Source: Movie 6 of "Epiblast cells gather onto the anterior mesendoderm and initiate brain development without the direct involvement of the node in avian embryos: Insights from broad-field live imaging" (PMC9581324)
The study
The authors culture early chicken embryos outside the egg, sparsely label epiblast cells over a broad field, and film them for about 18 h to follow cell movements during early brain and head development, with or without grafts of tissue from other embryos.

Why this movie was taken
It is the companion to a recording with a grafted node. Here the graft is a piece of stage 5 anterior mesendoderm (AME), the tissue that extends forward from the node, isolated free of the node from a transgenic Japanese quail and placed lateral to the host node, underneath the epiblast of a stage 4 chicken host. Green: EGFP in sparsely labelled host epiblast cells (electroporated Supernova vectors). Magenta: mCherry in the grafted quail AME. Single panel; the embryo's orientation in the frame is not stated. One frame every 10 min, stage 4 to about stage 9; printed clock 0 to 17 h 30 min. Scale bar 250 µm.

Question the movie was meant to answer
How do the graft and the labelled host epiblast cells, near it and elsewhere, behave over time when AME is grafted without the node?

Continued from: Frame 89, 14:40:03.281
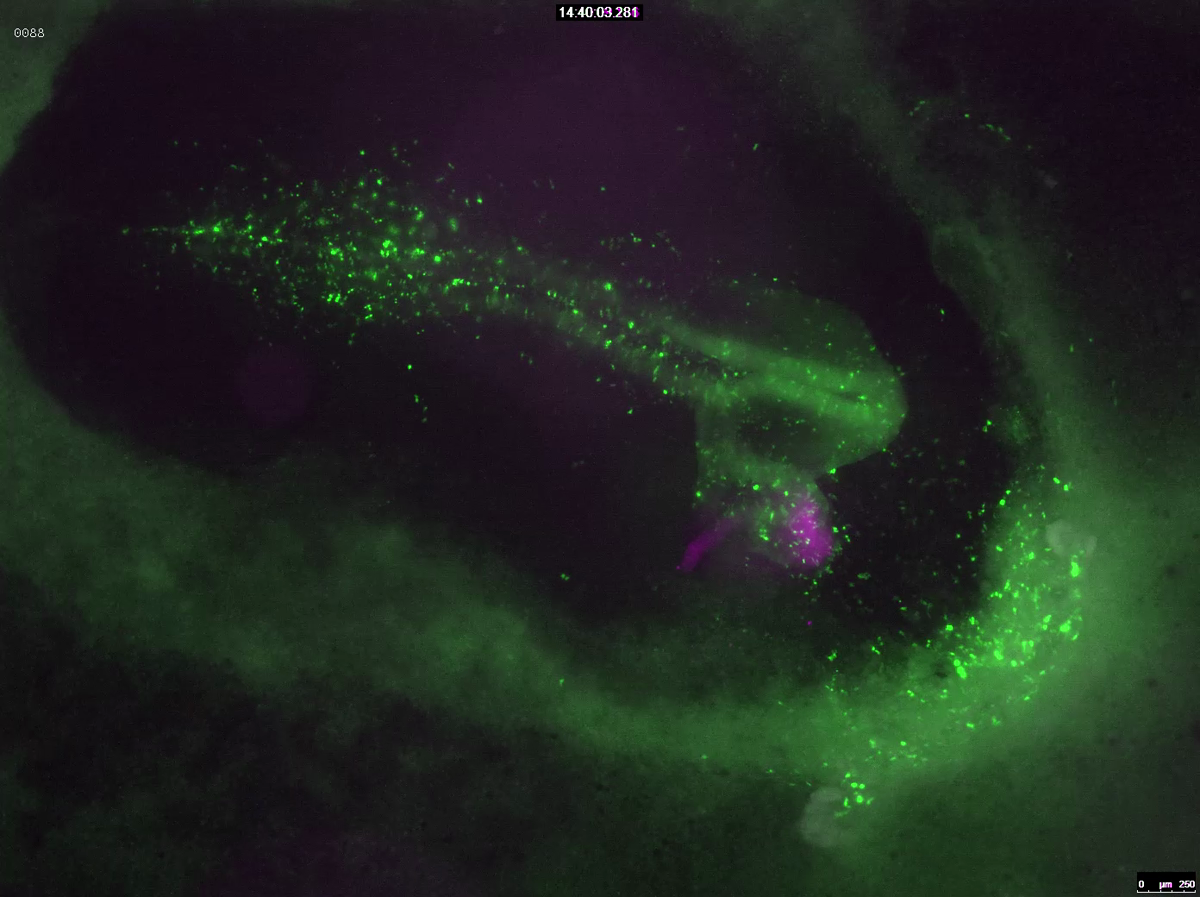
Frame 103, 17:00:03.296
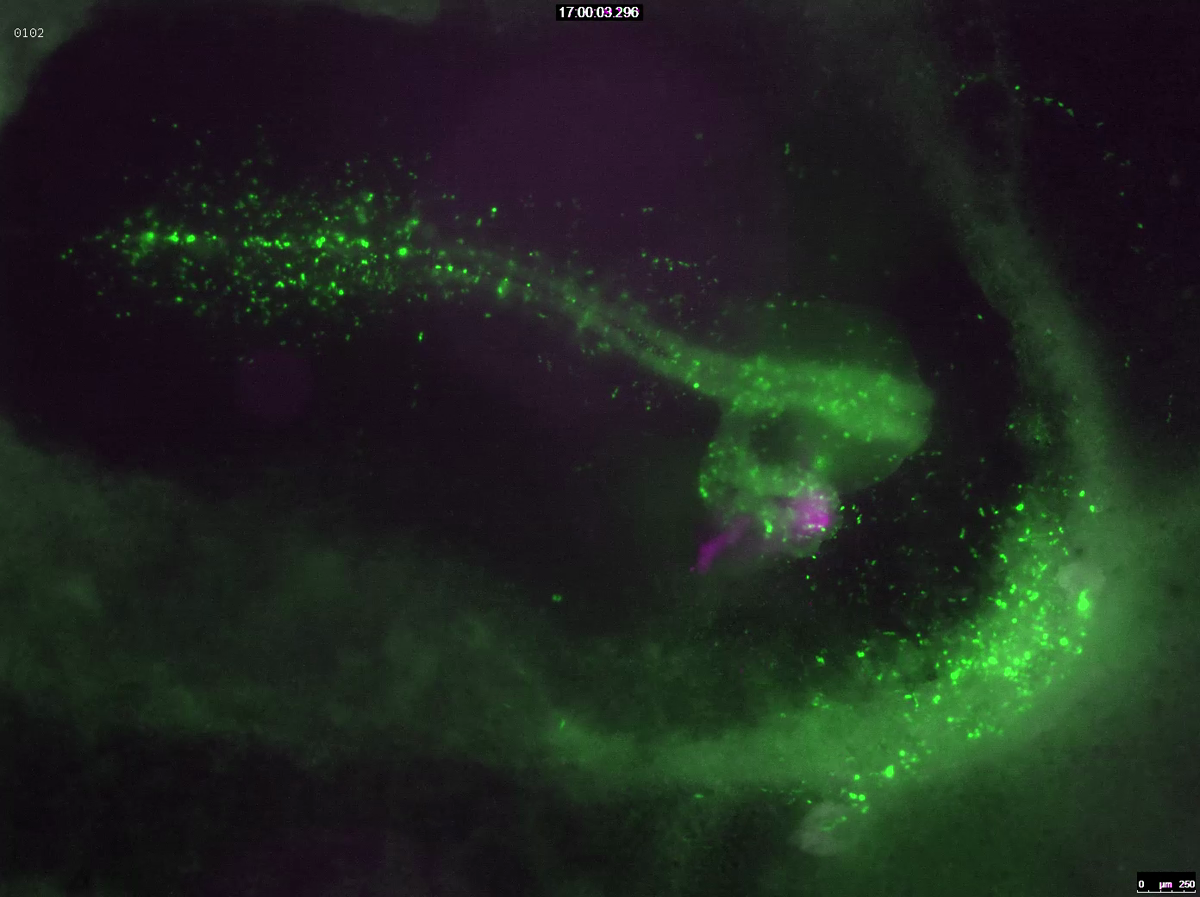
The host neural folds are coming together in the head: the cleft between the EGFP-bearing ridges narrows until they look like one thick band, with only faint traces of a groove. Tube closure is likely, but overlap in this surface view could look similar. Behind the head the neural plate thins to a narrow cord. More posteriorly, EGFP cells now form a long midline row, and the tail end extends about another 250 µm, so convergent extension and probably streak regression continue. The head tip's roughly 100 µm forward shift is largely shared with the rim ahead of it, so some is drift.

The epiblast over the AME condenses and appears to fold. Two bright EGFP bands now flank a clear lengthwise cleft above the anterior AME, a smaller counterpart of the host's groove and folds. The tracked sheet there loses about a quarter of its area, the patch draws in toward the host head, the sparsely labelled gap shrinks, and the anterior AME compacts beneath it from about 315 to 240 µm. The patch stays short, its posterior end runs into the host band and it sends out no axis of its own, and the AME's posterior strip does not lengthen. This fits AME gathering epiblast into a small secondary neural fold without the node's axis elongation. Paired bands are harder to explain by mechanical bunching alone, though neural identity remains untested.

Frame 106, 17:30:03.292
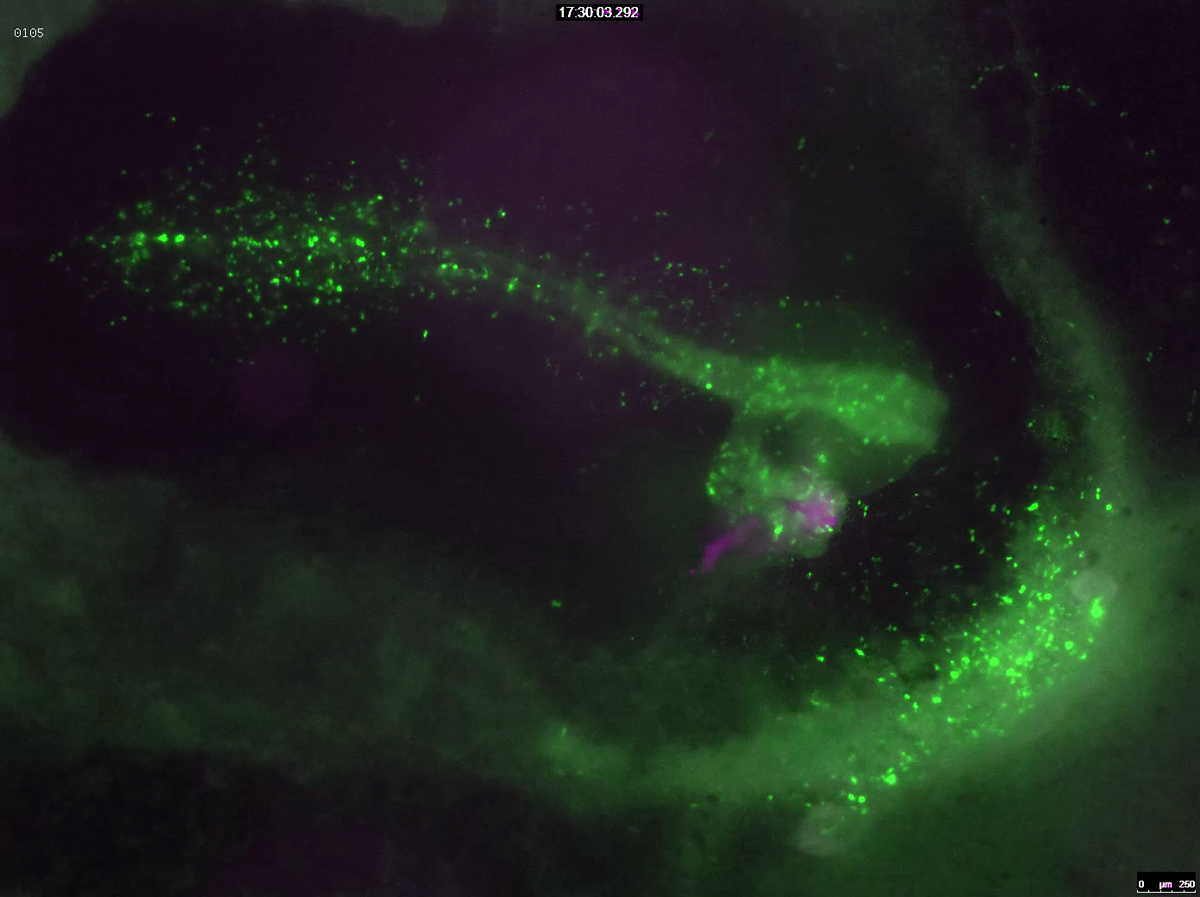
The embryo keeps elongating while the epiblast over the AME holds its form. Over 30 min the posterior EGFP tail extends about 50 µm backward, and midline cells near it move with it. Cells along the narrow neural plate and the head shift about 20–70 µm the other way. The anterior rim shares that forward shift, so part of it is drift or sheet expansion rather than head growth, but the opposed tail movement shows real lengthening, probably from continued convergent extension and streak regression.

The EGFP patch moves forward about 40 µm, nearly in step with the head, as expected if they are now mechanically joined. The AME beneath lags slightly, and the sparsely labelled gap persists. By the end, the patch keeps its two bands and cleft, is joined to the host plate at its posterior end, and has produced no separate posterior axis. Overall, the AME first elongated and was then mostly carried, while epiblast above it gathered and took a small, folded, head-like form. This matches the secondary brains reported over AME grafts, with Otx2 and Gbx2 expression (PMC9017232), and supports AME gathering epiblast without the node's axis elongation; in this embryo neural identity remains untested and there is no control graft.

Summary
The host epiblast converges on its midline and extends posteriorly, while a node-free quail AME graft gathers nearby epiblast into a small second head-like structure. At 0 h the AME is a compact block about 350 µm long, lateral to the node. By 3 h 40 min it has elongated anteriorly to about 520 µm, and by 6 h to about 600 µm. By then EGFP cells on the graft's side are already converging on the midline; by 8 h 20 min both sides are, and midline cells travel posteriorly. From about 7 h, cells ahead of the AME draw in toward its anterior end. By 10 h 40 min the host forms a long axial band, and the AME is drawn medially, arches and stops advancing.

Between 10 h 40 min and 14 h 40 min, epiblast above the AME forms a rounded patch bridged to the host plate, while the host head folds around a groove. By 17 h the patch also shows two bands beside a cleft. By 17 h 30 min the host folds look like one thick band and its axis has kept lengthening. The patch lies beside the host head, over compacted anterior AME, and has no posterior axis of its own.

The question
The movie answers much of this. Without the node, AME elongates for about 6 h, then is mostly carried medially by host tissue; it neither disperses nor forms a long axis. Cells ahead of it could be followed from 220–420 µm away to the patch margin, and the sheet above it contracts from about 12 h, most strongly after 14 h 40 min, so the density is not only rising reporter brightness. A few cells from the area opaca border reach its margins. Elsewhere, epiblast converges on the host midline and elongates posteriorly, while many anterolateral rim cells stay in area opaca. In the companion node-graft movie the graft is still compact at 3 h 45 min and elongates later; in other embryos, node grafts that had not yet extended AME gathered no epiblast, and AME grafts gave Otx2- and Gbx2-expressing secondary brains, some fused to the host at their posterior end (PMC9017232). Neural identity is not tested in this movie, and no inert control graft is shown.

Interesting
1. The patch joins the host plate by a curved bridge, leaving a sparsely labelled gap (14 h 40 min onward). The gap is probably head ectoderm, as reported between paired heads (PMC9017232). Host and grafted AME may compete for epiblast between them. The form is clear, but competition is a guess. Grafting at different distances, with dense labelling and cell tracking, would test it.

2. The AME becomes a compact anterior part under the patch and a thin posterior strip reaching beyond it, faintly connected. These are probably prechordal plate and anterior notochord, and only the former may hold epiblast above it. I am confident of the shape and unsure of its role. Grafting the anterior and posterior halves separately, with GSC and TBXT staining, would test this.

3. Late in the movie, bright EGFP cells line up in the posterior midline (17 h 30 min). They could be future floor plate or cells near the regressing node or streak. The row is clear, its identity is not. Sections stained for SOX2, TBXT and FOXA2, plus backward tracking, would tell.

